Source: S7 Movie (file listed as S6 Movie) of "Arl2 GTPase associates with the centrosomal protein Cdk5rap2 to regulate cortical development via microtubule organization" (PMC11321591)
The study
The authors ask what the small GTPase Arl2 does in mouse cortical development, by knocking it down or overexpressing normal and mutant forms in embryos and in cultured neural progenitor cells (mNPCs, from E14 mouse cortex).

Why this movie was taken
It is part of the tests of microtubule growth. Live cultured mNPCs express EB3-GFP (green), which binds the growing plus ends of microtubules; moving spots are called comets. Four panels, top to bottom: vector control; overexpressed wild-type Arl2 (Arl2-WT); Arl2-Q70L, a dominant-active form; Arl2-T30N, a dominant-negative form. Spinning-disk super-resolution imaging. The printed clock (minutes:seconds) runs from 00:00 to 05:28 over 83 frames, so about 4 s apart if evenly spaced. Scale bars 10 µm.

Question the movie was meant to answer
How do EB3-GFP comets move, and how many are there, in each of the four conditions, and do the conditions differ?

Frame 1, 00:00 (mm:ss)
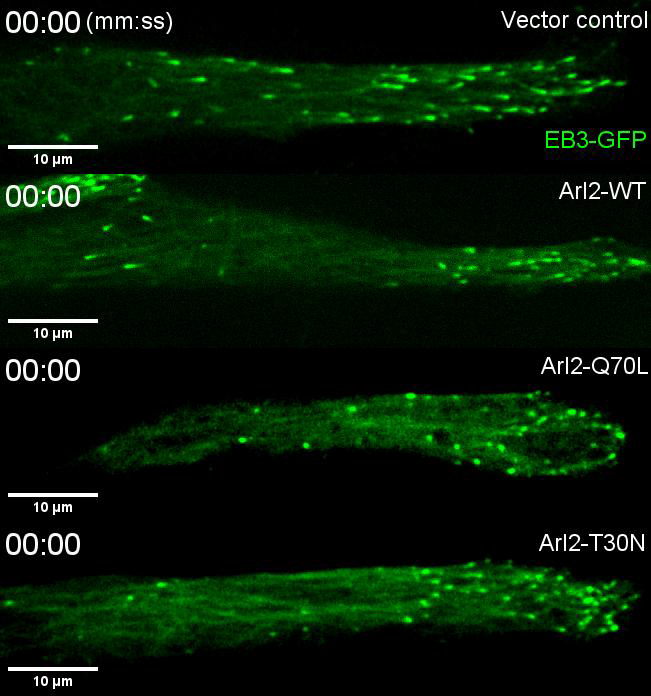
Each panel follows the growing microtubules in a process of a cultured neural progenitor. EB3-GFP binds the recently added tubulin at a plus end, where GTP hydrolysis and phosphate release are incomplete. The cap therefore forms a comet whose length generally rises with growth speed, and its bright head should lead. Growth consumes αβ-tubulin dimers; in other work Arl2 acts with tubulin cofactors such as TBCD in making and recycling them, so altering Arl2 could change how many ends grow and how fast.

In the control, many ends carry elongated caps aligned with the process and enriched toward its tip, as expected of fast growth along a parallel array. Arl2-WT also has elongated caps, clustered in its distal process and sparse in the wider region behind it. In Arl2-Q70L, the EB3 spots are fewer than in the control and mostly round, many along the cell edge and around a dark, spot-poor area at the tip. Arl2-T30N has numerous short or round spots crowded at the tip, over a faint fibrous signal that probably reflects EB3 along microtubule lattices.

Compact caps suggest slow or paused growth in both mutants, but tilted microtubules or EB3 clusters could look similar. One still of one region per condition cannot show movement, so speed and direction remain untested.

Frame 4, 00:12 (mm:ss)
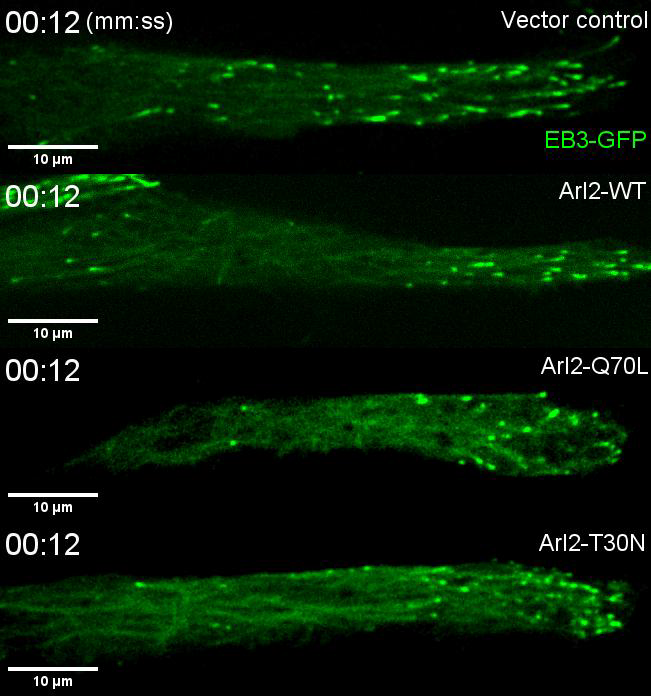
Microtubule growth is now directly visible. In the control, a comet along the lower edge advances tipward by about 1 µm every 4 s, roughly 14 µm/min, as fast plus-end polymerization would. EB3 also extends into a slender protrusion at the tip, so a microtubule is probably entering it. Comets in the narrow Arl2-WT process likewise run tipward, and those I can follow cover about 0.7–1 µm per 4 s, so extra wild-type Arl2 has not obviously slowed growth. In its wide region, though, a comet heads away from the tip at about 11 µm/min, so microtubules there probably grow outward in the opposite direction.

In Arl2-Q70L, a round spot on the upper edge creeps tipward only about 1 µm in 12 s, while another nearer the tapered end shifts slightly the opposite way. Some shaft spots are lost, through growth stopping or leaving focus.

In Arl2-T30N, one shaft comet moves away from the tip by about 2 µm in 12 s, its tail trailing tipward, so at least one microtubule there is oppositely oriented and fast. The crowded tip spots are slower: together they drift tipward at about 4–5 µm/min, less than half the control rate, which supports the slow growth I suggested from their compact caps.

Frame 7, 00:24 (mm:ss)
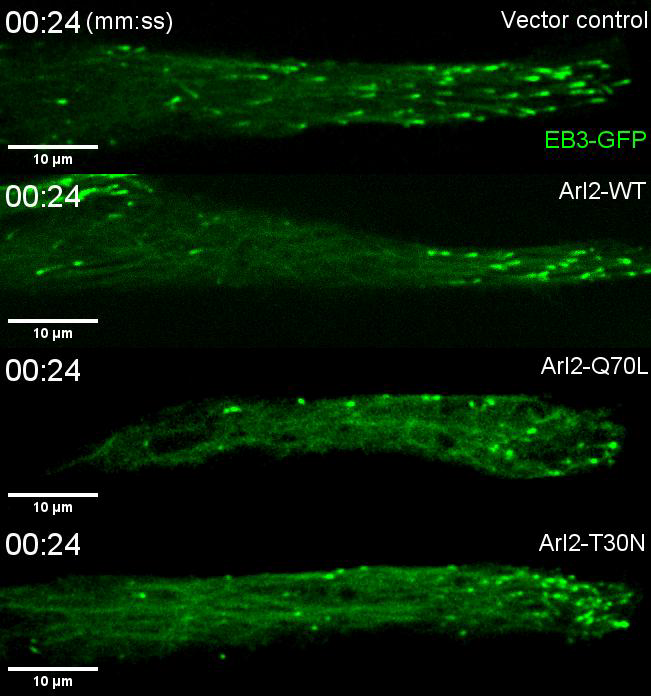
Plus ends in the control and in the narrow Arl2-WT process keep polymerizing persistently. A control comet along the lower edge advances about 4 µm in 12 s, nearer 20 µm/min than the 14 I estimated earlier. Arl2-WT comets move tipward by about 1 µm every 4 s, and new caps appear where the process narrows, through fresh nucleation, rescue or growth into focus; those in its wide region still run the other way. EB3 disappears from the control's slender protrusion, so that microtubule probably stopped growing there, though it could have left the focal plane.

Arl2-Q70L behaves differently. Two spots on its upper edge, toward the tapered end, shift only about 1 µm or less over the last 8 s, and one on the lower edge stays put before fading. This supports slow or stalled growth at some ends, perhaps because usable tubulin is limited, but non-growing EB3 clusters remain possible.

In Arl2-T30N, caps are still packed at the tip, where they advance tipward at only about 4–5 µm/min, while the shaft has few. High EB3 density there therefore goes with slow growth, not fast growth.

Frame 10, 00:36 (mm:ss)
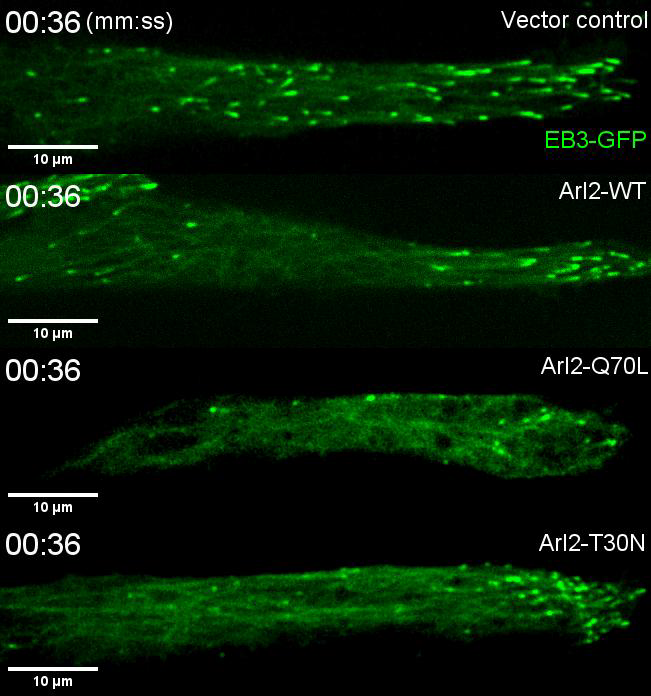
Microtubules in the control shaft are being replenished: more caps now lie well behind the tip, some oblique, so new ends are nucleating, being rescued or coming into focus there as others reach the tip. Arl2-WT supports the steadiest tracks. Comets entering its narrow process cover about 3 µm in 12 s, near 16 µm/min, still tipward. In its wide region the caps mostly travel the opposite way, at about 10 µm/min, with their tails trailing tipward. Plus ends thus diverge from a cap-poor zone between the two regions, as they would if microtubules start near there and grow outward on both sides.

Arl2-Q70L revises my stalled-growth reading: along the upper edge, one spot advances about 2 µm tipward (about 11 µm/min) while another, near the tapered end, travels over 1 µm the opposite way (about 6 µm/min). These behave like growing ends, in both orientations. Several spots along the lower tip margin vanish, leaving fewer active ends in focus.

In Arl2-T30N, an elongated cap reaches a pointed protrusion at the tip, probably a microtubule growing into it, so its caps are not uniformly compact. Most caps at the crowded tip still advance slowly, near 4–5 µm/min.

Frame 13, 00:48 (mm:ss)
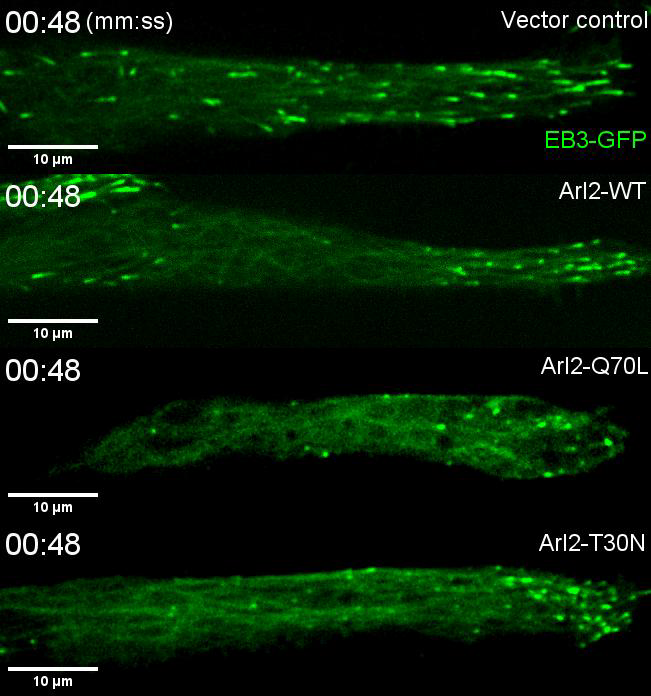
Plus ends keep growing in all four cells, but the two mutants grow more slowly as a population. Control caps gain roughly 0.7–1.4 µm per 4 s tipward, while oblique and nearly transverse caps farther back suggest a less parallel array. In Arl2-WT, three traceable caps in the narrow process advance only about 2 µm in 12 s (10–11 µm/min), so my earlier 16 µm/min does not represent a steady rate.

In Arl2-Q70L, an upper-edge cap still creeps tipward at about 9 µm/min, faster than most of its neighbours, whose overall advance near the tip is only 3–4 µm/min. More spots light up around the tip, including its lower margin, so the loss I noted there was temporary. Growing ends probably come and go there, though refocusing could contribute.

In Arl2-T30N, an upper-edge cap covers about 1.7 µm tipward in 12 s (8 µm/min), below typical control speed, and the tip crowd stays near 4–5 µm/min. EB3 persists as a thin line in the tip protrusion, consistent with a microtubule inside. Neither mutant blocks polymerization, but both slow it in these cells.

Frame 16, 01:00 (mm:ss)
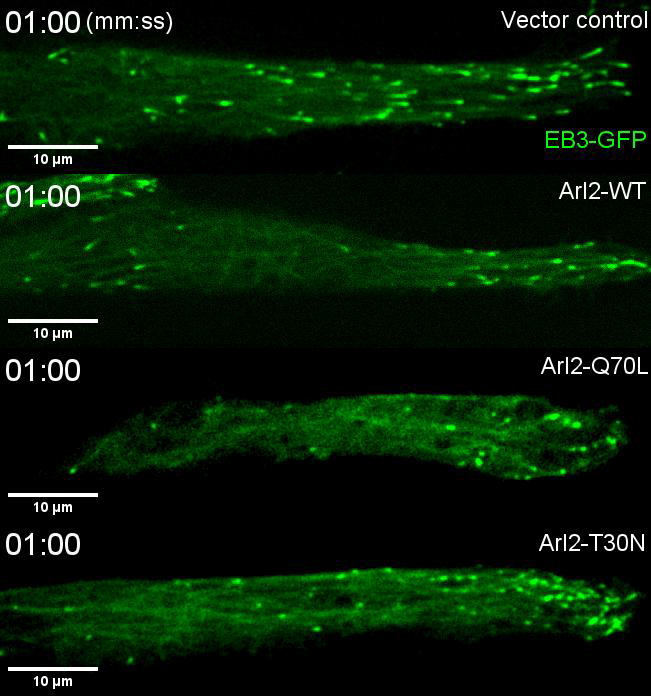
Microtubule plus ends keep polymerizing in all four cells, but the ends I can follow differ in speed. In the control, lower-edge caps near the tip still advance roughly 1 µm or more per 4 s, and at the upper tip margin some caps now point obliquely outward, so those microtubules are splaying toward the edge. Two Arl2-WT caps in the narrow process cover only about 1.7–1.9 µm in 12 s (8–9 µm/min). Caps at its far end converge into a thin line, probably microtubules bundling where the process narrows.

In Arl2-Q70L, an interior spot moves only about 1 µm tipward in 12 s. New spots appear on the lower side behind the tip and at the opposite, tapered end; the latter fits a plus end facing that way, but its growth is not traced.

In Arl2-T30N, EB3 leaves the tip protrusion, so growth there probably stopped, although defocus is possible. More caps dot its shaft, so the sparse shaft I described was partly temporary.

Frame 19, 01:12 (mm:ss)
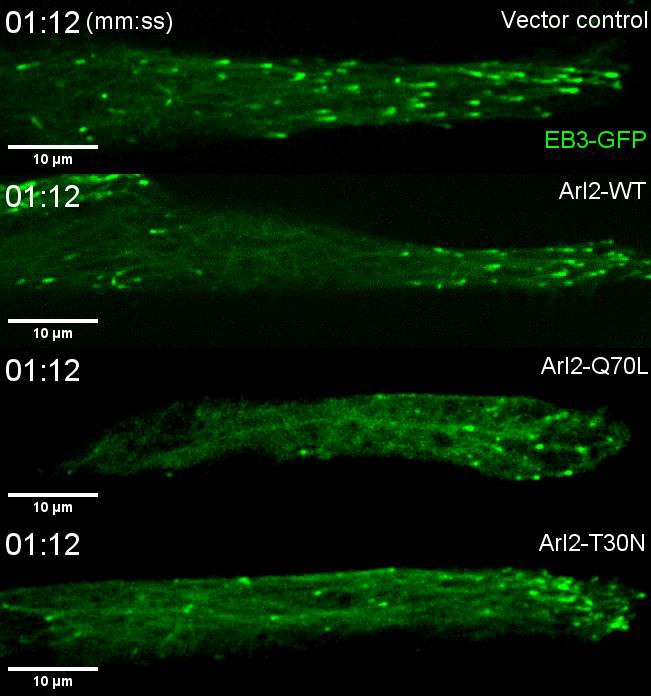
Microtubules at the control tip grow out to the cell edge and then lose their caps. The caps splaying along the upper tip margin persist until about 01:08 and are nearly gone by 01:12, and another cap overshoots the lower edge and fades. Catastrophe or pausing at the edge would fit, although ends leaving focus would look similar. A control cap behind the tip advances only about 1.5 µm in 12 s (8 µm/min), as slow as many mutant caps.

Arl2-WT ends also vary: one covers about 2 µm in 8 s, while a lower-edge spot barely moves. The line at the far end resolves into separate caps, so it was probably overlapping caps rather than a lasting bundle.

In Arl2-Q70L, an interior cap gains about 1.8 µm tipward, while a lower-edge spot shifts about 1 µm the other way, again suggesting mixed polarity. The tapered-end cap fades, and the brightest tip spots dim.

Arl2-T30N keeps its tip crowded, with EB3 at the extreme tip again, so growth there is probably intermittent.

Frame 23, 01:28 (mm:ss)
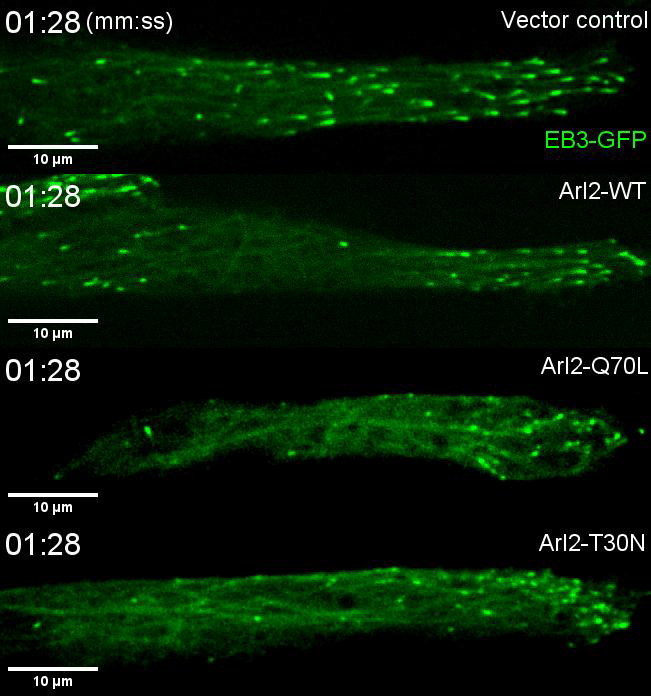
Microtubules keep growing in all four cells, and neighbouring ends differ in speed. One control cap in the distal process advances about 3 µm tipward in 16 s (12 µm/min). Behind it, two caps in the control's rear run away from the tip at about 6–9 µm/min, so opposite orientation is not peculiar to the mutants: this control array also grows outward both ways from its rear region. Two Arl2-WT caps share the upper edge where the process narrows: the rear one covers about 5 µm (19 µm/min), closing on a leader that hesitates, then resumes and averages 11. Because both presumably share one tubulin pool, local factors or pausing probably set part of this variation.

In Arl2-Q70L, the tapered-end spot moves about 1.3 µm outward, supporting a plus end facing that way, and a lower-edge spot shifts about 1 µm away from the tip. Both are slow, near 5 µm/min. Caps gather along the lower margin behind the tip, and a steeply tilted cap appears in the tapered half, fitting a less parallel array.

Arl2-T30N has a shaft cap moving away from the tip at about 7 µm/min. Its tip stays crowded, but the bright cap at the extreme tip is lost.

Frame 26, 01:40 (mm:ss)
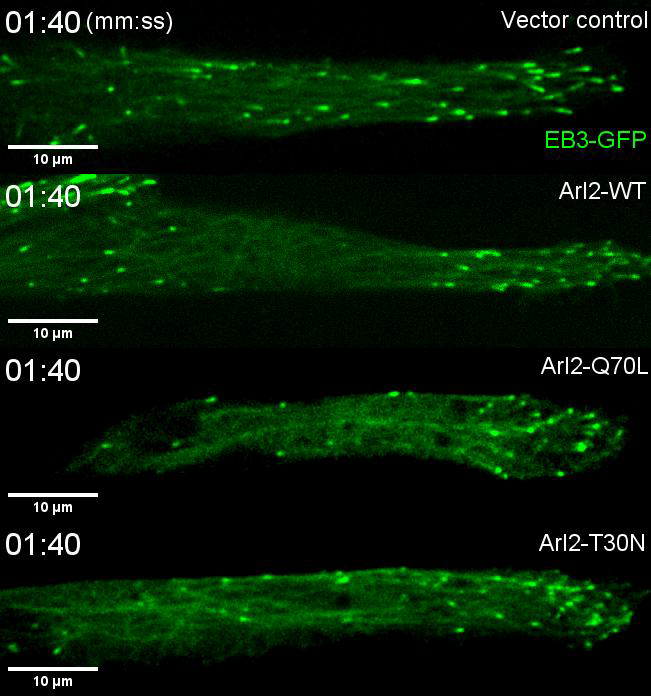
Plus ends keep growing in all four cells, and individual microtubules switch pace. In Arl2-WT, the rear upper-edge cap catches the leader, and the overlapping pair runs on tipward about 3.4 µm in 12 s (17 µm/min). The leader's earlier hesitation was therefore temporary, supporting pausing over a fixed growth rate. A lone cap farther back fades without advancing, through arrest or defocus.

In Arl2-Q70L, the lower-edge end persists, shifting another 1 µm away from the tip (5 µm/min), as slow growth would. Yet one cap in the tapered half probably covers over 1 µm toward that end in the last 4 s, so even this cell is not uniformly slow. The lower-margin cluster behind the tip thins out.

Arl2-T30N's shaft cap keeps moving away from the tip at about 7 µm/min, strengthening the case for mixed polarity; the tip stays crowded. Control caps again splay at the upper tip margin, while oblique and transverse caps in its rear region show a locally less ordered array.

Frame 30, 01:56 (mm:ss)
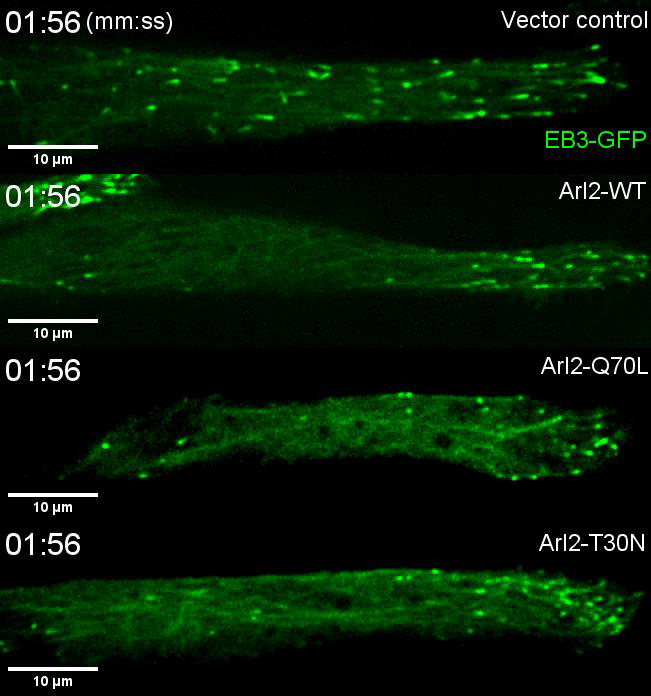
Microtubules keep growing in all four cells, mixing steady runs with near-arrest. A lower-edge control cap advances about 1 µm per 4 s tipward over the last 8 s (15 µm/min), while the cap ahead fades near the edge, again fitting catastrophe, pausing or loss of focus. Curved and transverse EB3 signals in the control shaft suggest bending or crossing microtubules.

In Arl2-WT, the overlapping pair slows around 01:48, then moves on. A spot just behind the narrow process brightens yet shifts under 0.5 µm in 12 s, so a paused end, a steeply tilted one or an EB3 cluster is possible even here.

Arl2-Q70L forms an oblique line several micrometres long behind its tip: perhaps a long cap, aligned caps or lattice-bound EB3, so its caps are not always round. The tapered-end spot vanishes, then one reappears nearby, possibly another plus end on the same route.

Arl2-T30N's tip stays crowded while its shaft loses bright caps; I can no longer securely follow the cap moving away from the tip.

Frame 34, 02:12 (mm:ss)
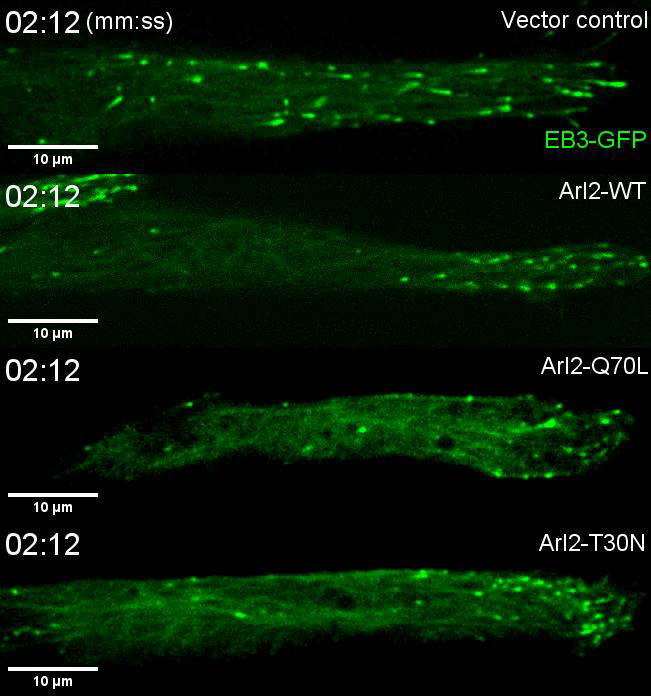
Most microtubules keep polymerizing toward the tips, and control ends now reach the cell margin. One leading control cap advances about 2.6 µm to the extreme tip in 16 s (10 µm/min). Two lower-edge caps diverge there, one angling outward, so their microtubules splay as they meet the edge.

In Arl2-WT, the nearly stationary spot behind the narrow process probably creeps about 1.6 µm tipward (6 µm/min), favouring a slow or resumed end over the fixed cluster I considered, although it is unclear at 02:08. A lower-edge cap barely moves, then gains about 1 µm per 4 s, again fitting a pause.

In Arl2-Q70L, the tapered-end spot moves steadily outward about 2 µm (7 µm/min), strengthening the case for a slow plus end facing that way. The oblique line shrinks to a compact cap without its front advancing, so a single fast, long cap is unlikely.

Arl2-T30N keeps its crowded tip, with tilted caps now fanning there and still advancing near 5 µm/min. A bright shaft cap moves away from the tip by about 1.4 µm in 16 s (5 µm/min), another end growing the opposite way.

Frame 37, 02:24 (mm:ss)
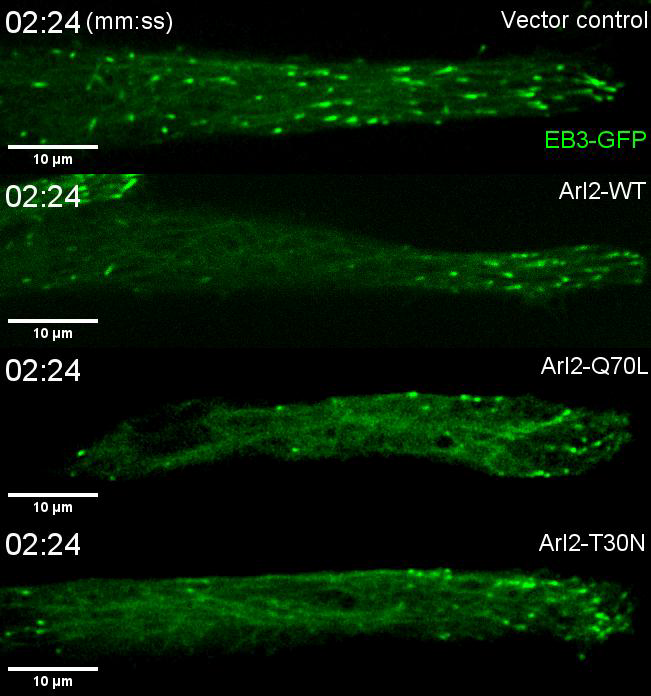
Microtubules go on growing in all four cells, and the clearest change is in Arl2-Q70L, where a compact cap behind the tip advances about 2 µm tipward in 12 s (10 µm/min) along the oblique line. A fainter trail stays behind it, so the line I saw is probably EB3 along a microtubule or bundle that this end follows, rather than one long cap. Elsewhere in this cell a lower-side spot moves about 1.5 µm away from the tip and the tapered-end spot creeps outward and brightens, while an upper-edge spot barely shifts for 8 s. Q70L thus mixes growth in both orientations with near-arrest.

Arl2-WT is no faster here: two caps entering its narrow process advance only 1.3–1.9 µm (6–9 µm/min), including the formerly near-stationary end, which supports slow growth over a fixed cluster. More caps, some oblique, light up in its wider region.

Control caps crowd and cross at the tip, and the shaft refills behind them. Arl2-T30N keeps its crowded tip and gains a row of caps along the upper edge, while the shaft cap I followed away from the tip dims almost to background, through slowing or defocus.

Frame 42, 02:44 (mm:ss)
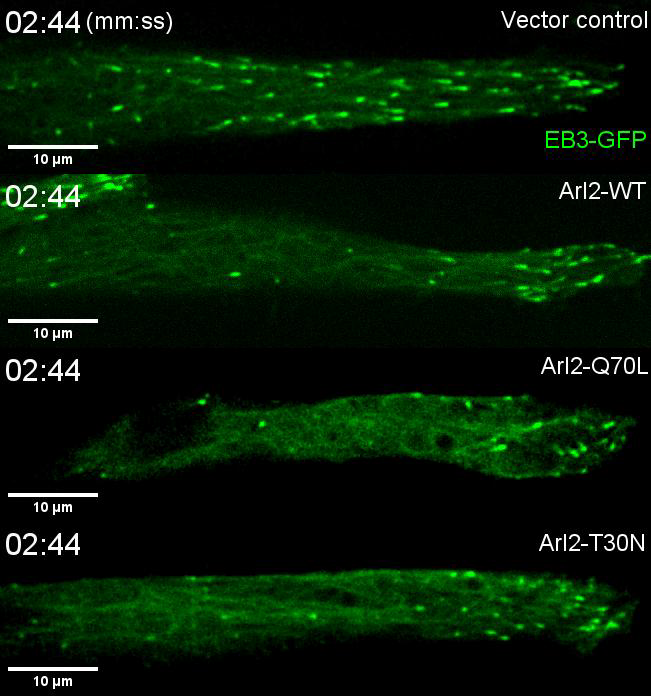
Plus ends keep polymerizing in all four cells, and Arl2-WT shows where many finish. Its caps collect at a small bulge on the lower margin of the distal process, close to fine protrusions, and remain clustered there for several frames, so arriving ends probably slow or turn outward at that edge. Another cap runs into the extreme tip as a thin line.

In Arl2-Q70L, several elongated caps now lie inside the formerly spot-poor area of the tip, without a clear rise in the tip's total, so ends have redistributed there; this further weakens my early picture of mostly round EB3. Along the upper edge, a cap runs about 2 µm away from the tip in 20 s (6–7 µm/min), passing others that face the tip. The tapered-end spot is lost, by growth stopping or defocus, so the slow outward run I followed has ended.

In Arl2-T30N, the upper-edge row advances tipward at about 6–8 µm/min, faster than the tip crowd. A bright control cap, possibly overlapping ends, moves about 2 µm in 12 s (10 µm/min), so the fastest T30N ends approach it. The control's transverse rear signals disperse, leaving more aligned caps.

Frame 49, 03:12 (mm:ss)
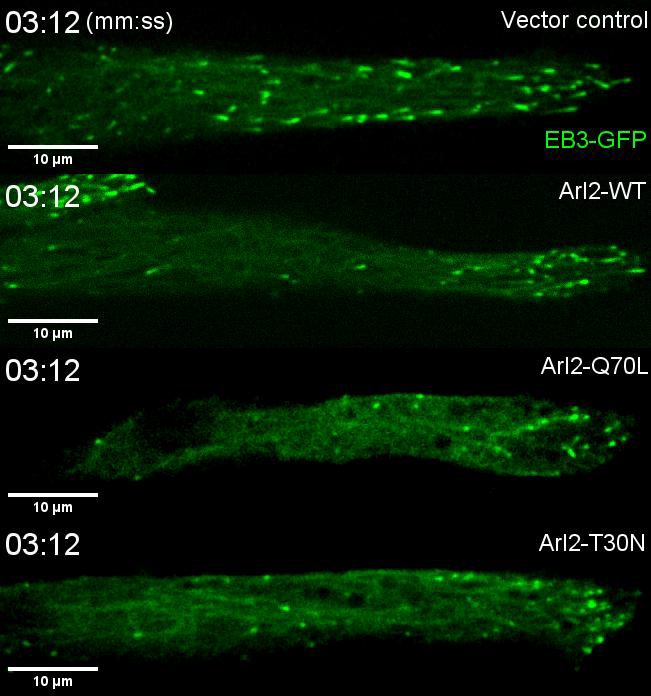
Plus ends keep polymerizing in all four cells. Control microtubules now grow in single file along the lower edge, where a row of aligned caps persists from about 03:04. They probably share a bundle as a track. Short, variously tilted caps refill the control's rear, where one runs away from the tip at about 10 µm/min, as others have there before, and one long cap reaches the extreme tip.

In Arl2-WT, the cluster at the lower bulge breaks up by about 03:04, so growth there ended or moved on: the bulge only temporarily gathered ends. A neighbouring Arl2-WT process carries much denser caps, warning against treating counts from one process as a condition effect.

In Arl2-Q70L, two spots in the tapered half hold position for 8–12 s, then disappear, and a new tapered-end spot shifts under 0.5 µm in 8 s, fitting pausing or EB3 clusters. Its tip dips slightly in bright caps around 03:04, then recovers by 03:12, so ends there turn over without emptying the tip. Arl2-T30N keeps its crowded, fanned tip, still advancing near 4–5 µm/min, above a cap-poor shaft.

